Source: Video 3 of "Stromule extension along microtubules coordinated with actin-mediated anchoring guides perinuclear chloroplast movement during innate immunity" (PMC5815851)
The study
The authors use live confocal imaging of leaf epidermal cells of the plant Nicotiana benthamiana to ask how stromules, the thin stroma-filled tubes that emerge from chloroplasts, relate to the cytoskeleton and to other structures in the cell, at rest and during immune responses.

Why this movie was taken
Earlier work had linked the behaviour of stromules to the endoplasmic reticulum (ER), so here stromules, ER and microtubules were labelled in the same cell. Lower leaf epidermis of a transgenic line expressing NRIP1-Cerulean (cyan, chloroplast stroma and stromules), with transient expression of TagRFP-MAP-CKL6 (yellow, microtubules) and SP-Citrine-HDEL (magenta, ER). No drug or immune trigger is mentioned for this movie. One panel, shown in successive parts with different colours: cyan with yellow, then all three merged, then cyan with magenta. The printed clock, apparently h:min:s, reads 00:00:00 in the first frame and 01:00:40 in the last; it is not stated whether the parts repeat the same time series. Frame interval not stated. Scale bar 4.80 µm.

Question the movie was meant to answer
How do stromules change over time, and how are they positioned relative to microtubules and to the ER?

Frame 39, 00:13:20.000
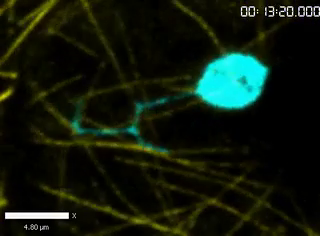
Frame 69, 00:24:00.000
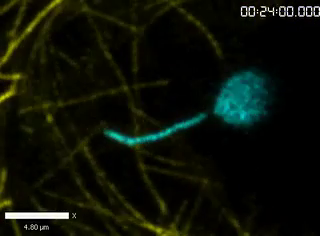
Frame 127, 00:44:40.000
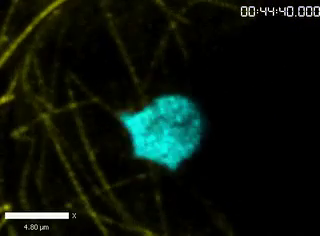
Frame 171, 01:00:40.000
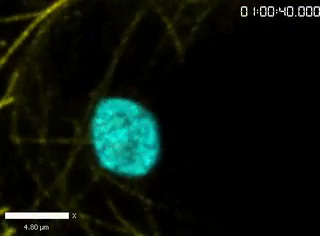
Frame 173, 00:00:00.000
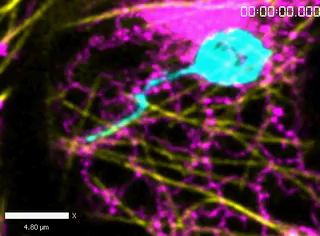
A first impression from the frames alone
The chloroplast body travels along its stromule and stops where the tubule had been held. Seen: the body changes little in position until about 29 min, tapers into the stromule base, then moves several µm along the tubule as it shortens. By 43-45 min a body corner sits at the old bend while the larger ER polygons nearby barely shift. The route matches a line the stromule marked out earlier, in a cell with no stated immune trigger. Inference: an anchored stromule may steer or pull the body. Actin acting directly on the body, with the stromule passively taken up, fits nearly as well. The background does not predict this.

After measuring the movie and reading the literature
Chloroplast follows its own tube, as already reported
In one resting leaf cell a chloroplast moved about 5 µm along its thin tube while the tube shortened, but it also moved backward earlier and did not stop at the tube's old bend; the source paper already reports and counts this kind of movement.

Chloroplasts can send out thin stroma-filled tubes, stromules. The reader noticed one chloroplast in a cell with no stated immune trigger that seemed to travel along its tube and stop at the tube's old bend.

What speaks against a broad claim comes first. This is one chloroplast, shown three times in different colours. Over the hour its movement was no better aligned with its stromule than shuffled timing gives (p = 0.67), and only 1 of 5 legs lay within the paper's 30 degree criterion. From 6 to 15 min it moved 2.7 µm away from the stromule while attached. Shorter windows within the advance are aligned or not depending on where they start. The tests that would show cause, cutting the tube and imaging actin, cannot be run on this file.

One leg stands. From 29 to 44 min the body moved 5.2 µm net, 10 degrees from the stromule axis, as the tube shortened from about 9 µm to nothing and a body corner reached the old bend. The body dims between 20 and 33 min, so I compared bright times, 18 and 44 min: 5.8 µm, with leading and trailing edges advancing about equally. ER drift was about 0.2 µm. The travel is real.

The rest of the description fails. The body was not still before 29 min, and it did not stop: both edges moved on by about 2.6-3.5 µm from 44 to 60 min. The tube also re-extended past the bend from about 33 min, so the body followed a changing tube.

In other movies, 3 of 5 opened contain an event of this kind by eye (Videos 8, 9, 12), all chosen by the authors as examples. In Video 8 only 2 of 11 tracks exceed 5 µm. With actin disrupted in Video 10, 1 of 29 tracked bodies moved over 2.5 µm against 3 of 19 in the control, without drift correction. That is compatible with actin moving the body directly.

The source paper makes this a main result: movement along stromules at rest and toward kinks matching anchor points, angle correlations of 0.76 and 0.85, actin at kinks (Fig 6), and panels of pulling and opposing force (Fig 8-supp 2). It states that drive versus guidance is unknown. Plastids following nuclei with stromules extended are also known (PMC5498514).

I judge the one leg an example of the paper's stromule-directed class (0.7), as a description; that the tube pulled is 0.3. Little is left as new, beyond one body's reversals.

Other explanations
(1) Actin on the body, stromule taken up passively. For: 1 of 29 tracked bodies moves over 2.5 µm in cytochalasin D and the paper reports near-complete halt; off-axis and backward legs. Against: the paper still sees stromule-directed movement after partial actin disruption. Not excluded here, about 0.4; a rival about cause, compatible with the class above. (2) A body wandering in all directions that happens to align once. For: p = 0.67, 1 of 5 legs. Against: 5.2 µm with closure on the bend and a tapered base. About 0.2. (3) Local ER or cytoplasmic flow carries both. For: ER contacts linked to plastid behaviour (PMC10726010). Against: global ER drift of 0.2 µm; local flow not measured. About 0.15. (4) Focus or rotation artefact as the whole explanation: tested and against it, under 0.03, though it contributes to 4-min angle scatter.

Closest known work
PMC5815851 (opened, passages and figures): nearest. Same line, same phenomenon without immune trigger, kinks and actin anchors, angle statistics, and the drive-or-guide doubt. Left as new: only that this one body in Video 3 also moved backward and past its bend, which is detail of one cell. PMC10726010 (opened, passages): ER contact sites linked to plastid and stromule movement; differs in source of pull and in the stromule retracting to the body. PMC5498514 (opened, passages): plastids with extended stromules follow a moving nucleus, and stromules can be pulled out of stationary plastids by opposing movement; relevant to passive stromules, differs in needing the nucleus (Arabidopsis). PMC4739594 (not opened, abstract only): stromules form in vitro.

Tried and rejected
Three colour parts as repeats: same clock. Global ER drift: about 0.2 µm. Focus artefact: rejected by focus-matched times and both body edges. Quiet body before 29 min, and a stop at the bend: rejected. Alignment over the whole hour: fails against circular shifts, p = 0.67; this test has low power because stromule direction changes little. My first claim that all 4-min windows from 28 to 44 min are aligned: withdrawn, depends on window length and offset. First tracker failed on the dim body and was replaced. Stromule-angle readings near 29 deg at about 28 min are segmentation errors and were dropped in a check. Video 10 tracks lack drift correction and do not reproduce the paper's oryzalin decrease (a different measure).

